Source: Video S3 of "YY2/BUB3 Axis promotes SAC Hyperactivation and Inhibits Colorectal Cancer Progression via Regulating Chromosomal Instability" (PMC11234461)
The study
The authors look for transcription factors that influence the spindle assembly checkpoint, the safeguard that monitors chromosome attachment during mitosis. They change the level of one candidate, YY2, in HCT116 cells, a near-diploid human colorectal cancer line, and film the cells dividing.

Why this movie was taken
It shows untreated wild-type HCT116 cells, the control for a YY2-knockout line filmed in the same way. DNA is stained with Hoechst 33342, added 30 min before imaging and displayed here in green; no other structure is labelled. Single panel, widefield inverted fluorescence microscope, live cells at 37 °C and 5% CO2. Images were taken every 5 min; the printed clock, read as hours:minutes, runs from 00:05 to 01:40. Played at one frame per 200 ms. No scale bar is visible in the two frames seen. The XML labels this file Video S3, although its file number is s001; the other control movie (S1) also shows HCT116 cells.

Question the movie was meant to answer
How does the DNA of a wild-type cell change through mitosis, and how long does this take?

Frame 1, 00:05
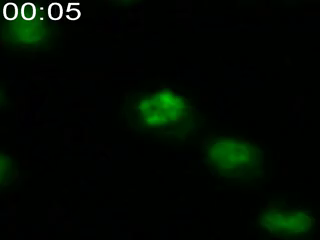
These HCT116 cells carry about 45 chromosomes, each of which must be copied, condensed and shared equally between two daughters. At mitotic entry, CDK1-cyclin B activity and condensins compact the chromatin, the nuclear envelope breaks down, and spindle microtubules capture the kinetochores. Unattached kinetochores generate the checkpoint signal, the Mad2- and BubR1-containing complex that restrains APC/C-Cdc20. Once all are attached, APC/C triggers destruction of securin and cyclin B, so cohesin is cleaved and sister chromatids part. Hoechst reports only the DNA, so spindle, kinetochores and envelope must be inferred; the interval from condensation to separation is an indirect readout of how long the checkpoint holds. This wild-type timing is the baseline for judging cells without YY2.

The central cell has already begun condensing its chromosomes: its DNA is gathered into bright, coarse clumps with dark gaps between them and a knobbly outline, and no metaphase plate has formed. That fits late prophase or early prometaphase; without an envelope marker I cannot say which, and mitotic entry probably preceded this frame. Its nearest neighbour has dimmer, smoother chromatin, as expected in interphase. The more distant cell's elongated, two-lobed DNA is probably an irregular interphase nucleus, though its stage is uncertain from one frame.

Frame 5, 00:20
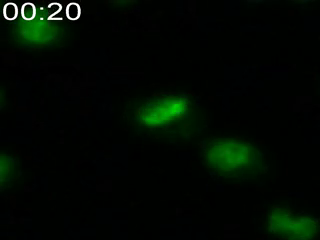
The central cell has brought its chromosomes onto the spindle equator, going from scattered clumps to a metaphase plate in about 10 minutes. At 00:10 its DNA is drawn into two dense masses joined by fainter chromatin, probably a prometaphase ring of chromosomes around the forming spindle, seen obliquely. By 00:15 they form one compact bar. This speed makes prometaphase the likelier reading of the first frame. Kinetochore motors such as CENP-E, chromokinesins pushing on the arms and microtubule attachment from both poles probably drive the congression; none is labelled.

At 00:20 the DNA is still a single plate, so the sisters have not visibly separated. An aligned plate does not prove that the checkpoint is satisfied: a few kinetochores may still be signalling, or cyclin B and securin may still be falling. The plate has turned slightly and looks broader, probably because the spindle is rotating or tilting. The neighbours remain uncondensed, supporting interphase, including the two-lobed nucleus.

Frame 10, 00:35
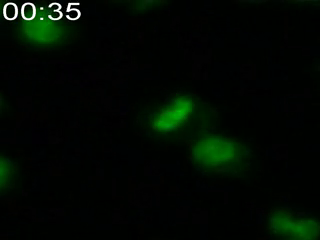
The central cell is holding in metaphase: its chromosomes have formed a single plate since 00:15, and 20 minutes later the sister chromatids still show no visible separation. Cohesin must therefore still be holding most of them together. Either some kinetochores are still feeding the checkpoint, or it is already off and cyclin B and securin are still falling towards the level that frees separase; DNA stain alone cannot tell these apart. Strong blue illumination prolonged mitosis in RPE1 cells (PMC10620154), and exciting Hoechst could do the same here, so this duration is best compared with knockout cells filmed identically.

The plate keeps one orientation from 00:20 to 00:30, then swings back by about 15 degrees by 00:35, with no lasting change in its width. Cortical dynein pulling on astral microtubules could rotate the spindle, but the whole rounded cell may also be rolling: it and its interphase neighbour have moved towards each other, bringing their nuclei from about two nucleus lengths apart to little more than one. The neighbour's chromatin remains uncondensed, and the two-lobed nucleus is essentially unchanged.

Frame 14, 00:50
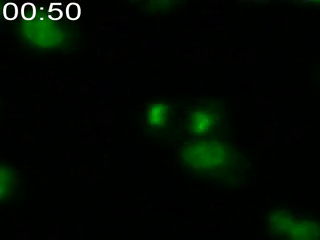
The central cell has separated its sister chromatids: it still held one plate at 00:45, and five minutes later it has two compact DNA masses about a nucleus length apart. The checkpoint must therefore have been satisfied, or overridden, before this, letting APC/C-Cdc20 destroy securin and cyclin B until separase cut the remaining cohesin. The abruptness fits separase's switch-like activation. Such wide spacing suggests late anaphase, with shortening kinetochore microtubules (anaphase A) and spindle elongation (anaphase B) probably both contributing.

Before this the plate swung a further 15 degrees or so by 00:40, then held that orientation at 00:45, so the spindle had probably stopped rotating shortly before anaphase. The sisters then parted across the plate, within about 25 degrees of perpendicular, as a bipolar spindle predicts. Each set is little more than half the plate's length, probably because its chromosomes have converged toward a pole. No lagging chromosome or bridge is visible, though one small chromosome could escape widefield detection. The plate lasted about 30–40 minutes, and anaphase began at least 40 minutes after the first condensed frame; mitotic entry was not filmed. The nearby cells remain in interphase.

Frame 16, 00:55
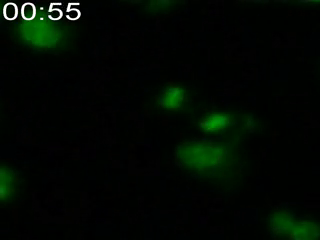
The daughter chromosome sets have nearly finished separating and are probably passing from late anaphase into telophase. The distance between them grew by less than a tenth over these five minutes, far less than in the preceding five, suggesting that spindle elongation is close to its limit. Both sets remain compact. One has dimmed while its sister has not, which fits a change of focus or tilt better than decondensation of both. Falling CDK1 activity and phosphatases such as PP2A-B55 should now be allowing nuclear envelopes to re-form, but Hoechst cannot show this.

The line joining the sets has swung by roughly 20 degrees, and the set nearer the interphase neighbour has turned more than its sister, so the two are no longer parallel. Faint Hoechst haze in the cytoplasm roughly outlines the cell, and between the sets this outline has narrowed by about a third, probably where an actomyosin ring is drawing in the cleavage furrow. Independent pivoting fits daughters beginning to move separately on either side of it. No DNA bridge appears in the gap. A very faint patch beyond one daughter, linked by haze to the neighbour's cytoplasm, is of unclear origin; its position outside the gap argues against a classic lagging chromosome.

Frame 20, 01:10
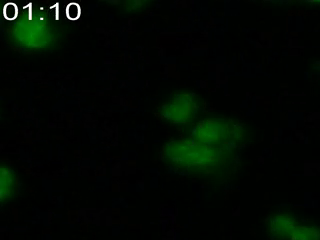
The two daughters are rebuilding interphase-like nuclei, which places them in late telophase. Their chromatin starts to loosen by 01:00 and loosens most clearly by 01:05; at 01:10 each mass covers about twice the area it had at 00:55 and is about as dim as the interphase neighbour. The summed signal of each mass has not fallen, so similar DNA now fills more space. The other nuclei barely dimmed over the same 15 minutes, so bleaching is an unlikely cause, though slight defocus may contribute. With CDK1 low, phosphatases probably reverse condensation while envelopes seal and nuclear import swells the nuclei. Visible decondensation thus follows sister separation by about 10–15 minutes.

The daughters also drew closer by 01:00, then kept roughly that spacing. This supports the earlier reading that elongation was ending, and probably reflects spindle disassembly and cell reshaping; whether cytokinesis is complete cannot be seen. From 01:05 the daughter beside the neighbour has a dim extension that reaches the faint patch, and the two move together, so the patch is probably part of that daughter cell: out-of-focus nucleus or dye-bearing cytoplasm. A micronucleus is not excluded. No bridge is visible.

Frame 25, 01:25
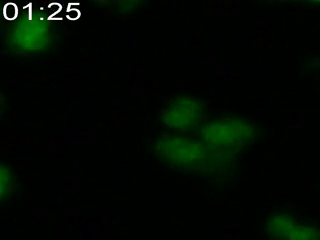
The two daughters are settling into early G1-like nuclei and beginning to move as separate cells. Between 01:15 and 01:25 the daughter beside the interphase neighbour shifts away from its sister, which hardly moves, so the gap between their nuclei widens. The neighbour's nucleus slides slightly the other way while the haze of cytoplasm behind it stays put. The daughters are probably flattening and re-spreading as adhesions re-form after mitotic rounding, though a midbody could still link them.

Their chromatin stays dim and diffuse, and the daughter farther from the neighbour has grown by only about a fifth in area since 01:10, so most visible decondensation was already over. Lamins and nuclear import probably continue to expand the nuclei more slowly.

In the shifting daughter, the dim extension brightens until it matches the rest, absorbing the faint patch and lengthening the nucleus by almost half while its sister's length stays the same. This may be part of one nucleus coming into focus as the cell flattens, or another body overlapping it, so the apparent elongation is not clear evidence of growth. No bridge spans the gap.

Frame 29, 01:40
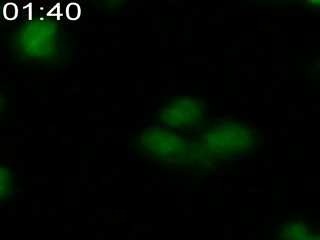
The interphase neighbour is crawling away while the two daughters largely hold their places, with the division of the DNA already complete. The chromatin of all three clustered nuclei stays diffuse and similarly bright, with no recondensation, consistent with early G1 in the daughters. Since 01:25 the neighbour's nucleus has moved about half its own length, nearly half of that after 01:35, while the daughters' nuclei drift only slightly; cells elsewhere do not follow it, so stage drift is not the cause. Until 01:35 its faint cytoplasm trailed behind the nucleus with the tip in place, and by 01:40 that tail has drawn in. This looks like a migrating cell releasing its rear adhesions and pulling its tail forward, probably by myosin II contraction, although only one time point shows it.

The faint arc seen at 01:40 therefore lies between the neighbour and one daughter, not between the sisters, and grows out of the neighbour's cytoplasmic haze. It is not a chromatin bridge between sisters. The daughter beside it now has a nucleus some 45% larger in outline than its sister's; overlap with haze or another body could explain this, as could a flatter cell.

This wild-type cell took 10 minutes from first condensed frame to plate, held it 30–40 minutes, separated sisters by 00:50 and decondensed about 15–20 minutes later: the baseline for the knockout.

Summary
At mitosis, an HCT116 cell compacts its chromosomes, captures them on spindle microtubules and keeps sister chromatids joined while unattached kinetochores restrain APC/C-Cdc20. Once this brake lifts, securin and cyclin B are destroyed, separase cuts cohesin, and falling CDK1 activity lets nuclei re-form. Hoechst shows the DNA and a faint cytoplasmic haze, so these molecular steps are inferred.

The central cell's chromosomes were already condensed at 00:05, probably in early prometaphase. They formed a ring-like arrangement by 00:10 and a plate by 00:15. The plate stayed single through 00:45; it swung by about 30 degrees between 00:30 and 00:40, then held still. Sisters had separated by 00:50, and by 00:55 the sets had moved only slightly farther apart while the haze between them narrowed, probably at the furrow. Chromatin began loosening at 01:00 and was diffuse by 01:10. No nucleus recondensed up to 01:40, consistent with daughters entering G1, while the interphase neighbour crawled past them. No lagging chromosome or bridge between sisters was identified; the late faint arc joins the neighbour to one daughter. The nearby cells stayed in interphase.

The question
The DNA went from condensed clumps (00:05) to a plate (00:15–00:45), two compact sets (00:50–00:55) and diffuse daughter nuclei (01:10). The plate lasted 30–40 minutes. Sisters parted between 00:45 and 00:50, 40–45 minutes after the first condensed frame, and visible decondensation was largely complete about 20 minutes later. First frame to diffuse nuclei took about 65 minutes.

The movie answers the sequence clearly but the duration only partly: mitotic entry came before filming, sampling is every five minutes, and one cell gives no measure of variation. The paper's other control movie (S1) agrees: its cell is uncondensed at 00:00 and its sisters are parting at 00:45. In the knockout movie (S4), a cell already condensed at 00:05 has widely separated sisters by 00:30. One cell per movie cannot establish an effect of YY2, and none reports checkpoint activity.

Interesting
1. The interphase neighbour closed on the dividing cell as the plate swung, and by 01:40 its nucleus had travelled about one and a half times its own length past it. In MDCK cells, E-cadherin contacts recruit LGN and orient the spindle (PMC5216124), so contact may help orient this one. The coincidence is fairly clear, but causation is a guess. Filming isolated and touching cells with labelled membranes and tubulin, with and without blocking E-cadherin, would test it.

2. A faint haze surrounded the neighbour from 00:05 and its tip stayed in place while the nucleus moved on, then drew in by 01:40. The late arc is thus most likely the neighbour's trailing cytoplasm, with fairly high confidence. The patch beside one daughter from 00:55 merged with that daughter's nucleus, which ended larger than its sister's; why is unresolved. Confocal stacks with H2B, lamin and membrane labels would separate dye, micronucleus and overlapping nuclei.

3. The distant two-lobed nucleus was at least as bright at its waist as in its lobes at 00:05, but the waist narrowed and by 01:05 a dimmer line crossed it. Two overlapping nuclei sliding apart would do this, in a binucleate cell or in two adjacent cells; a single lobed nucleus changing shape remains possible. Confidence is low to moderate; lamin and membrane labels, with earlier filming, would decide.

